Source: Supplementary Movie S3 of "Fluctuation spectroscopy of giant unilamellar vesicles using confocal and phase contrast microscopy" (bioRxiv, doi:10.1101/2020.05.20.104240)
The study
The authors film cell-free giant unilamellar vesicles (GUVs), synthetic lipid bilayer spheres made by electroformation, and analyse the thermal undulations of their equatorial contour to obtain membrane bending rigidity. They compare confocal with phase contrast imaging and examine factors that may affect the measurement.

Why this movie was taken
It accompanies the part on structures near a vesicle. It shows a GUV of the lipid DOPC close to a bud of another vesicle. There are no cells. The membrane carries the fluorescent lipid Texas Red-DHPE (0.8%), shown in grey; bright means dyed membrane. Single panel, confocal section, 40x/NA 0.6 air objective, pinhole 1 Airy unit, with correction for dye polarization. Described as real time at 13.2 frames per second; the file's 393 frames would make about 30 s if none were dropped. No clock or scale bar is visible in the frames supplied, and the vesicle's size is not stated.

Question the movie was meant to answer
How does the outline of the GUV fluctuate over time, and how do the fluctuations compare at different positions around the contour?

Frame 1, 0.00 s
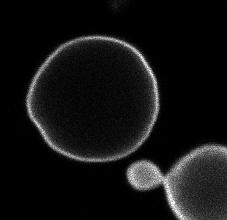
The large vesicle is a closed DOPC bilayer around water, with no cytoskeleton, proteins or energy source. Its lipids form a two-dimensional fluid that strongly resists stretching but bends easily, so collisions with water molecules keep it undulating. From other work, tension limits mainly the long-wavelength undulations and bending rigidity the shorter ones, so the spread of amplitudes across modes yields the rigidity. The movie will test whether a nearby structure disturbs this, by comparing the contour beside the bud with the rest.

The vesicle already looks slack: Texas Red-DHPE traces an unbroken but non-circular outline, with a blunt corner and a flattened, slightly indented stretch on flanks away from the bud. It therefore probably has more membrane than a sphere of its volume needs, although one frame cannot separate a passing undulation from a lasting shape. The contour facing the bud is smoothly curved, with a narrow dark gap between them, so no contact is visible in this plane; contact above or below it remains possible.

The neighbour's membrane narrows to a neck and continues into the rounded bud. The haze inside both is probably out-of-focus membrane, not dye in the lumen.

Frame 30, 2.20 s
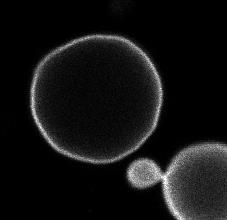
The bilayer is undulating freely, and this answers the question the first frame left open: the blunt corner and indented flank were passing undulations, not a lasting shape. Both have smoothed out by about 0.8 s, while flattened or slightly indented stretches come and go on other flanks. By 2.20 s a new one lies on the upper flank, well away from the bud. The membrane stays unbroken throughout, so water and lipid are probably just being redistributed within a closed vesicle that has excess area. Broad deformations should relax more slowly than short ones because bending drives them more weakly and they must move more water.

The membrane facing the bud is not visibly pinned: it has gone from rounded to flatter, still with a dark gap in this plane. Whether it fluctuates less than elsewhere cannot be judged from so few contours. The bud stays nearly round on its neck, while its parent vesicle also changes outline, so the parent too is probably slack.

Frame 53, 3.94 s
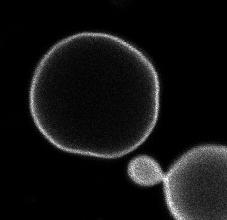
The bilayer now puts its excess area into its broadest undulations. Threefold and twofold modes both grow to about 3% of the radius by 2.80 s; the threefold one then fades, and by 3.64 s the contour is smooth but about 8% wider than tall. By 3.94 s the twofold mode has partly relaxed, and a shallow inward bend has formed on the lower flank, ending in a bulge beside the bud. Shorter bends turn over faster on top of this: a tight corner on the flank above the bud at 2.50 s is gone by 2.80 s, while the upper flank is flattened in most frames from 2.20 s to about 3.33 s. This fits the expected slower relaxation of longer undulations.

The membrane facing the bud also moves freely, from nearly flat to more strongly curved by 2.80 s, so nothing here suggests pinning. A dark gap remains in this plane.

The bud tilts slightly about its neck toward the large vesicle between 3.33 and 3.94 s, suggesting a flexible neck. Brownian motion or water moved by either vesicle could explain this; attraction is not required.

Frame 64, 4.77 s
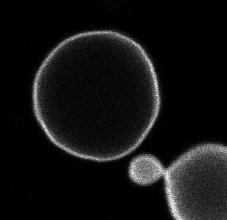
The membrane keeps reshaping without settling, and this interval weakens the neat split between slow broad and fast tight deformations. The fairly broad inward bend on the lower flank is gone by 4.09 s, although that flank flattens again by about 4.4 s. Relaxation rates describe averages, and superimposed modes can cancel or re-form, so following individual dents is a poor substitute for a mode-by-mode analysis. Tight corners are brief: one on the upper flank at 4.09 s has softened by 4.24 s, and one beside the bud at 4.47 s has rounded off by 4.62 s. Line-by-line scanning may slightly distort such fast features.

That corner shows that the membrane near the bud can still bend sharply; a dark gap remains, though equal amplitude is unproven.

The bud's tilt largely reverses as the neck shifts while the bud stays almost in place. The parent's body barely moves meanwhile, so the neck has moved along the parent's contour. It may be drifting within the fluid membrane, or the parent may be turning; neither shows sustained attraction.

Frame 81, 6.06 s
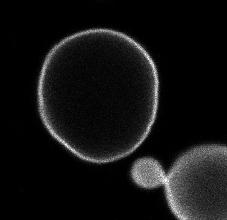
The slack bilayer puts much of its visible excess area into its broadest undulation, an elongation of the whole vesicle. The contour, nearly as wide as tall at 4.77 s, stays only modestly elongated until about 5.9 s; the elongation then nearly doubles within about 0.2 s, leaving it about 12% longer than wide at 6.06 s. The long axis runs oblique to the bud, so the bud need not be pulling it. Even the slowest mode can thus make a fast excursion. Water and lipid probably also shift out of this plane, which a single section cannot show.

Tighter bends come and go meanwhile. Corners form on the flank above the bud at 5.23 s and on its other side at 5.61 s, with the facing membrane flattened at 5.00 and 5.61 s and rounded again by 6.06 s. The membrane beside the bud thus remains mobile, across a persistent dark gap.

The bud tilts toward the large vesicle again because its neck shifts farther than it does. The parent's body does not shift that way, so the neck again moves along the parent's contour. The gap widens slightly, which argues against attraction.

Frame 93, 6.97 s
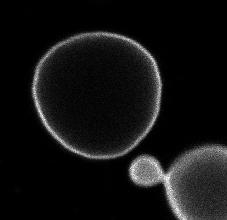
The slack bilayer gives back the elongation it had built up, as expected of a thermal excursion rather than a lasting shape. The vesicle widens and shortens fairly steadily, becoming about as wide as tall by 6.67 s, then slightly wider. It does not become circular: by 6.97 s the outline is a rounded triangle, so threefold undulation now contributes visibly. Excess area is probably moving between modes and out of this plane, with no need for lipid gain or loss.

Shorter bends turn over faster. A straight facet with a corner at each end forms on the upper flank opposite the bud at 6.67 s and is nearly rounded off by 6.97 s.

The membrane facing the bud flattens, with a corner just above it at 6.36 s, so it is still mobile. As it withdraws slightly, the bud and neck shift a similar small distance the same way, leaving the gap nearly unchanged. Water flow could couple them, but one coincidence cannot show this.

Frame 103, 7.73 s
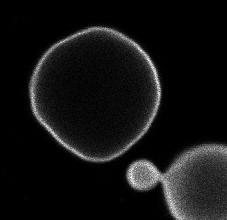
The slack bilayer adds shorter undulations to its threefold bulge. The threefold mode weakens but does not vanish, while a fourfold one grows from almost nothing to about 2.5% of the radius by 7.73 s, so several flatter stretches joined by tighter bends give a polygonal outline. One such facet, on the upper flank directly above the bud's parent, builds from 7.35 s, is sharpest at 7.50 s and has rounded off by 7.73 s. By then the upper flank opposite the parent is flat, and the lower flank on the side away from the bud is slightly indented. Bending elasticity probably flattens out each facet while thermal noise creates the next.

The section also ends slightly larger, having grown more in height than in width. The vesicle probably either flattened along the unseen axis or shifted relative to the focal plane; membrane stretching is unlikely, because it would need considerable tension.

Beside the bud, the membrane forms a corner at 7.12 s, rounds, flattens with a corner at its edge at 7.50 s, rounds again and ends flatter, so it is still not pinned. The bud tilts away and the gap widens slightly, again without sign of attraction.

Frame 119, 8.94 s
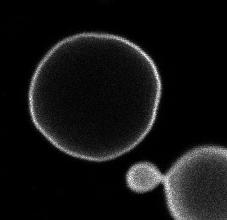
The slack bilayer holds one broad flattening for longer than most of the facets seen so far, then loses it quickly. The lower flank on the side away from the bud, already slightly indented at 7.73 s, is still indented at 7.96 s. It straightens into a long facet with a corner at each end at 8.33 s, and has bowed outward by about 8.6 s, after nearly a second in all. Its orientation shifts meanwhile, so several superimposed modes are probably changing rather than a single dent decaying.

The section also gives back its recent growth: after 8.33 s its height falls by about 4% while its width barely changes. This reversal supports reversible redistribution out of plane, or a shift relative to focus, over stretching or added lipid.

Facing the bud, the membrane goes flat to slightly indented at 8.11 s and rounds by 8.33 s, while by 8.94 s the flank just above has flattened. Mobility therefore continues there. The bud becomes slightly pear-shaped, so its membrane is probably also deformable. The gap widens to about a quarter of the vesicle's radius near 8.3 s and then narrows back to roughly its earlier width, so the two show no steady attraction or separation.

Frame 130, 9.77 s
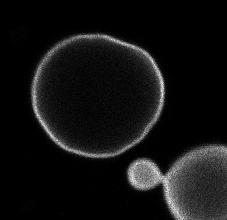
The slack bilayer builds an inward bend step by step, on the flank well above the bud and its parent. That stretch is rounded at 9.09 s, a straight facet with a corner at its end by 9.39 s, and clearly indented by 9.77 s. Growth over several tenths of a second resembles the earlier broad deformations, while the flattening opposite the parent at 9.24 s is gone by about 9.47 s. Bending elasticity should oppose such a dent, so thermal noise is probably feeding several modes that happen to add there.

The section's height falls another 4% at nearly unchanged width, again probably redistribution or movement relative to focus.

Facing the bud, the membrane facets at 9.09 s, shifts its corners and ends nearly flat, so it remains mobile. As it withdraws, the bud rises a similar amount and becomes rounder, leaving the gap almost unchanged. This is the second such joint movement. The neck and the parent's edge hardly rise, so drift shared by everything in view explains it less well than water displaced by the large vesicle, though the bud's own Brownian tilting remains possible.

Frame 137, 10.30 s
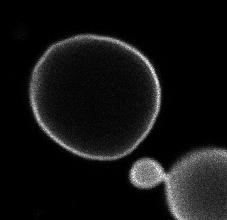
The slack bilayer loses the inward bend on its upper flank much faster than it built it. The dent is only a shallow flattening by 9.85 s and bows outward by 9.93 s. The same flank flattens again from 10.00 s, is slightly indented by 10.23 s and is rounded at 10.30 s. At thermal equilibrium, growth and decay should mirror each other on average, so slow growth followed by fast loss is probably chance addition and cancellation of modes rather than a directional process. Shorter bends are still brief: the corner on the flank above the bud's parent at 9.85 s is gone by 9.93 s.

Facing the bud, the membrane is still mobile and ends as a straight stretch with a tight corner beside the bud. This corner bulges toward the bud and narrows the gap, although the bud and its neck shift slightly away with the parent. The narrowing therefore comes from the large vesicle's own undulation, not from the bud approaching. A dark gap remains in this plane, with no visible adhesion.

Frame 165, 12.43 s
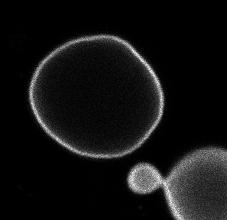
The slack bilayer holds its broadest undulation for about two seconds, an elongation that dominates this interval. From about 10.5 s to the end the section is mostly 8-10% longer along one axis, clearest at 11.36 s, when the contour is otherwise nearly smooth. The axis runs oblique to the bud, so the bud need not cause it. Such persistence fits the slow average relaxation of this mode.

Short facets keep forming and disappearing on top. By 12.43 s the flank above the bud's parent, rounded at 12.05 s, has become a straight facet ending in a tight corner. Building in under 0.4 s, this flattening supports chance addition of modes over any fixed growth rate.

Facing the bud, the corner moves and rounds off, a shallow dent appears at 11.74 s and is gone by 12.05 s, and flattening returns by 12.43 s. A membrane that can bend inward there is evidently not pinned in this plane.

The bud is drawn into a teardrop toward its neck at 10.68–10.99 s, then rounds up, which strengthens the case that it too deforms reversibly. The gap ends wider, as bud and neck shift away together.

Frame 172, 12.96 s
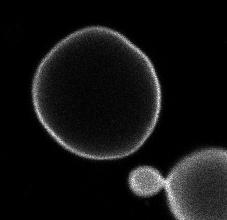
The slack bilayer reorients its broadest undulation within about 0.4 s. At 12.58 s the section is still about 10% longer along the axis it has held; by 12.96 s the long axis has swung by about 40° to point roughly toward the bud, with smaller amplitude. Height rises about 8% and width falls about 4%. Broad modes relax slowly on average but need not take equally long over every excursion. Height gains more than width loses, so the vesicle has probably also flattened along the unseen axis or shifted relative to focus.

Shorter undulations turn over faster. The facet above the bud's parent rounds off by 12.58 s and re-forms by 12.73 s; at 12.88 s it breaks into short facets joined by tight corners, largely smoothed one frame later.

The membrane facing the bud bends more tightly as this end of the vesicle advances, so it remains mobile. The bud tilts away about its neck, leaving the gap nearly unchanged. Movement away from an approaching membrane is not what attraction would give. Because the neck and parent barely follow, shared drift explains this less well than displaced water or the bud's own Brownian motion.

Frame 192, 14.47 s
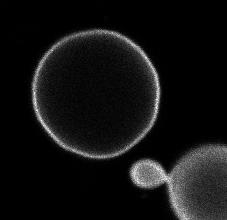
The slack bilayer gives back the tall outline it had just formed, ending nearly circular in this plane. Height falls about 3% while width dips by a similar amount near 13.5 s and then recovers, so area probably also moves out of plane or the vesicle shifts relative to focus. It passes through a squarish outline at 13.71 s, so fourfold undulation probably contributes briefly. A near-circular section does not mean tension has risen: modes may happen to cancel here, with excess area held elsewhere.

Facing the bud, the membrane is flattened at 13.18 s, bends into a corner above the bud by 13.94 s, and is almost straight at 14.47 s, so it still undulates freely.

The bud rises steadily and ends drawn into a teardrop. Its neck rises most of the way with it, so tilting adds only a few degrees, and the parent's edge rises about half as far. The bud thus mostly rides with its neck, which also moves along the parent. The facing membrane withdraws meanwhile, keeping the gap similar. Shared drift, water flow and Brownian motion could all contribute; adhesion is not visible.

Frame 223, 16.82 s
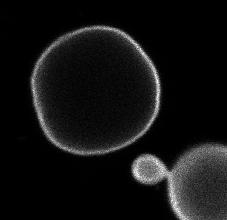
The slack bilayer leaves its near-circular outline within half a second, which bears out the caution that a near-circular section did not mean raised tension. Twofold undulation grows to about 3% of the radius near 15.4 s, making the section about 6% longer along an axis running roughly toward the bud, and is almost gone by 16.82 s. Shorter modes then dominate, and the outline is a rounded, roughly five-sided polygon. Along the way, a flattened flank opposite the bud's parent at 14.85 s becomes a corner between two facets by 15.23 s, the contour is smoother by 16.06 s, and a corner forms on the upper flank at 16.44 s.

Facing the bud, the membrane is smoothly curved at 15.61 s, kinks into a corner at 16.44 s and is gently rounded at 16.82 s, so it is still not pinned.

Bud, neck and large vesicle all end higher by similar amounts, with gap and bud tilt nearly unchanged. The parent's edge does not rise, so this is not drift of everything in view. Water moving with the large vesicle could carry the bud, or the two may have moved together by chance; attraction is not needed.

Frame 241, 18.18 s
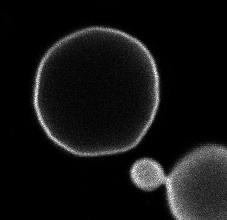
The slack bilayer gathers curvature opposite the bud, the clearest sign in this interval that the membrane there still bends in both directions. The facing stretch is straight to slightly indented at 17.05 s and rounds outward by 17.50 s. By 18.18 s it has sharpened into a corner between two straight facets. Such a corner probably needs several short undulations to add there briefly, and it resembles corners seen far from the bud, so the bud need not have caused it.

The flank opposite the bud's parent behaves similarly: it flattens by 17.50 s, dents slightly at 17.73 s and is round again by 18.18 s. Overall, the section ends about 3% taller than wide, a modest change in the broad mode.

The corner narrows the gap although bud and neck shift slightly away with the parent, which again argues against attraction. The bud changes from a teardrop to a rounder, slightly larger section, with a hazier interior. It has probably relaxed, tilted relative to the focal plane, or both.

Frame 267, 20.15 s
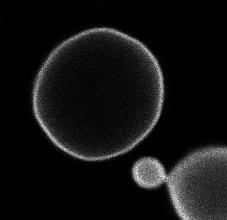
The slack bilayer dissolves the corner opposite the bud within about 0.3 s, as expected of short undulations that briefly added there. The facing membrane is then rounded or gently flattened, while similar corners form far from the bud, on the opposite flank at 18.49 s and above the bud's parent at 18.87 s. At 19.17 s shallow indentations appear on two nearly opposite flanks, one just above the bud, and both are gone by 19.47 s. Comparable deformation both near and away from the bud supports free undulation, though not equal amplitude.

The section enlarges between 19.47 and 19.85 s and stays larger, by roughly 4% in both directions. Growth in both at once suggests flattening along the unseen axis or a shift relative to focus; exchange among in-plane modes alone would not readily do this.

The bud is drawn into a teardrop, most clearly at 19.17 s, then rounds up again. Its parent ends more tapered toward the neck, so both membranes probably deform together. The dark gap ends nearly unchanged, without visible adhesion.

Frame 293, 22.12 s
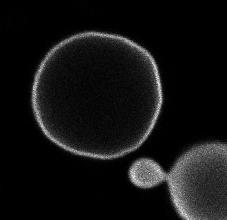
The slack bilayer gives back most of the height it had just gained, about 4%, while its width barely changes. The loss is not steady: height falls by 20.46 s, nearly recovers at 21.44 s and falls again by 21.82 s. So the enlargement just before was reversible, again probably redistribution out of plane or a shift relative to focus.

Shorter undulations ride on this. The flank above the bud's parent straightens below a corner at 20.84 s, the upper flanks flatten or dent slightly at 21.14 s, and the contour is smoother by 21.82 s. By 22.12 s the membrane facing the bud has a shallow inward bend ending in a corner beside the bud, so it still bends both ways.

The bud is gradually drawn into a teardrop away from its neck as the parent's tapered end rounds, so deformation is probably shared across the neck. The gap's final narrowing comes mainly from the large vesicle's corner, since the bud hardly moves then; a dark gap remains.

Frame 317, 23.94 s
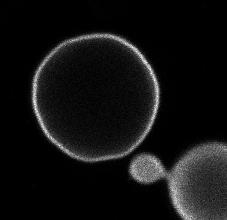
The slack bilayer keeps turning over its shorter undulations with little net change in section size, so its excess area is probably again being shuffled mainly among higher modes. The inward bend facing the bud is gone by 22.43 s and the contour is smooth at 22.73 s. Corners then appear on the flank farthest from the bud's parent at 23.03 s and on the upper flank at 23.34 s, each much softer one sampled frame later.

Beside the bud, the facing membrane straightens at 23.03 s, then forms a corner below a straight facet at 23.64 s. At 23.94 s a corner still faces the bud, with a shallow inward bend just beyond it, so the membrane there remains mobile.

This time the gap narrows mainly because the bud approaches: it rises more than its neck does, mostly by 23.03 s, while the parent's body stays put. Brownian motion or water flow could do this. The bud's rim also loses contrast against its interior by the end, so it has probably shifted relative to the focal plane and its closest point may lie out of view. Weak attraction cannot be excluded from one approach, but a dark gap remains and the facing membrane shows no pinning.

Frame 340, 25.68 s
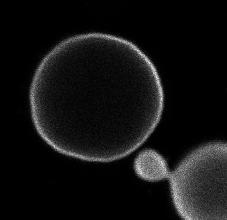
The slack bilayer drifts into a broader outline while shorter undulations come and go. Its width grows gradually by about 5% with little change in height, so the gain cannot be simple in-plane elongation. Flattening along the unseen axis or a shift relative to focus probably contributes.

Facets turn over faster. By 24.85 s the outline is polygonal, with indentation on the upper flank above the bud's parent and a straight facet ending in a corner beside the bud; both have largely rounded by 25.08 s. The flank opposite the bud's parent flattens, dents inward at 25.38 s and is almost rounded at 25.68 s.

Facing the bud, the membrane goes from corner to rounded to nearly straight, so it remains mobile. The bud lengthens toward its neck at 24.55 s, when its rim is barely brighter than its interior, so it probably lies partly off focus; the rim recovers by 25.38 s. The bud then tilts toward the large vesicle within 0.3 s and becomes a teardrop. Its neck does not rise with it, so rotation about a flexible neck, from Brownian motion or water flow, explains the narrowed gap better than shared drift. Weak attraction remains possible, but a thin dark gap persists.

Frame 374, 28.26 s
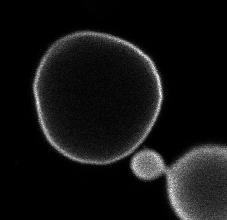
The slack bilayer passes from slightly wide to slightly tall while a threefold undulation grows, from almost nothing at 26.52 s to about 3% of the radius by 27.65 s, and stays near that size. The outline therefore ends as a rounded triangle rather than a simple ellipse. Width falls about 3%, mainly by 26.52 s, and height gains a similar amount, mainly after 26.97 s. The staggered timing also suggests several modes changing together.

Shorter bends recur on the flank above the bud's parent. It is a straight to slightly indented facet at 26.14 s, smoothly round at 26.97 s, then a facet ending in a tight corner at 27.81 s; by 28.26 s two softer corners replace it. Since other flanks also facet, chance addition of modes is likelier than a weak spot there.

Facing the bud, the membrane flattens at 26.97 s and ends gently rounded, so it still moves freely. The bud dips away, weakening the case for attraction, then returns by 27.81 s and rounds up. Its neck rises only after about 27.3 s, farther than the parent's body does, so tilting and movement of the neck along the parent probably combine. The final gap is very thin, and brief contact cannot be excluded, but no adhesion patch forms.

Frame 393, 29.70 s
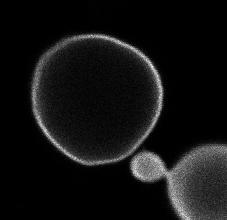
The slack bilayer returns to an outline about as wide as tall, but threefold undulation of nearly 3% persists, so it is still a rounded triangle. The section first swells, reaching its largest near 29.47 s, then shrinks back, again probably redistribution out of plane or a shift relative to focus. Shorter undulations remain quicker: a tight corner above the bud's parent at 28.94 s softens within one frame, and the upper flank is flattened at 29.70 s.

Facing the bud, the membrane goes from rounded to a straight, slightly indented facet by 28.72 s, forms a corner just above the bud at 29.25 s, rounds, then straightens again. The gap is narrowest near 29.3 s, under a tenth of the vesicle's radius from contour to bud edge, and is barely wider at the end although bud and neck have moved slightly away. Brief contact cannot be excluded, but the membrane keeps changing shape there, so no lasting adhesion is visible.

Over the whole movie, undulations shorter than the twofold mode average about 1.6% of the radius facing the bud, within a few percent of the rest of the contour, and no smaller when the gap is narrowest. Damping stronger than roughly 10% is therefore unlikely in this plane.

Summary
The large vesicle is a slack, fluid DOPC bilayer that behaved throughout as a thermally driven sheet: molecular collisions bend it, bending elasticity opposes this, and water damps its return. Its Texas Red-DHPE outline stayed unbroken while its shape changed reversibly. It was about 8% wider than tall at 3.64 s, about 12% longer than wide at 6.06 s, a rounded triangle at 6.97 s, about 10% elongated along another axis for two seconds until about 12.6 s, nearly circular at 14.47 s and a rounded triangle again from 27.65 s. Twofold to sixfold undulations averaged about 2.3, 1.7, 1.2, 0.7 and 0.5% of the radius and lost memory in about 1.3, 1.0, 0.5, 0.2 and 0.15 s, so longer waves are larger and slower. Single excursions could still be fast, as by 12.96 s. Section enlargements, as by 20.15 s, reversed, so redistribution out of plane or a shift relative to focus is likelier than stretching. The bud stayed on its neck, tilting, switching between round and teardrop, and moving with its neck along the parent's contour. The gap narrowed from about 30% of the radius near 17.0 s to about 8% near 29.3 s, without lasting adhesion visible.

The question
The movie answers this for the section seen. The outline fluctuates continually and reversibly, with broad and short undulations superimposed. After whole-vesicle drift and size changes are removed, undulations shorter than the twofold mode are as large facing the bud as elsewhere: the amplitude ratio is 0.98 with an uncertainty of about 10%, and 1.02 when the gap is narrowest. Their memory time there, about 0.5 s, lies within the spread around the contour. Including the twofold mode the ratio is about 0.9, but equally low values occur on flanks far from the bud, as expected when a few slow elongations favour certain axes. Pinning or strong damping by the bud is therefore unlikely. Damping below about 10%, or effects above and below this plane, could be missed.

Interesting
1. The bud kept its narrow neck for about 30 s. Spontaneous curvature and excess area together set whether a bud's neck is open or closed in other giant vesicles [PMC6096984]. Persistence is certain here; cause and neck openness are unknown. Bleaching the bud's lipid would test membrane continuity, a soluble lumen dye would test openness, and gentle osmotic inflation could test whether excess area sustains it.

2. The bud tends to move with the facing membrane. With slow drift removed, their movements along the line joining them correlate at about 0.58, well above the 0.3 reached by chance time shifts, while the parent follows the large vesicle only weakly (about 0.2). Shared drift of everything in view therefore explains little, and direct contact cannot explain it, since it holds across wide gaps. Coupling through the water is the likeliest cause, but the correlation is not clearly stronger at narrow gaps, so local currents carrying both remain possible. Tracking dye particles between them would test this.

3. The bud's parent looks hazier inside than the large vesicle, with a blurred upper edge. Its sharp edge is only about 20% brighter or less, and the bud's rim is about as bright as the large vesicle's, so a complete second bilayer, which should roughly double the signal, is unlikely. The parent is probably cut away from its equator. A z-stack comparing equatorial intensities would settle it, since lamellarity also affects stiffness.

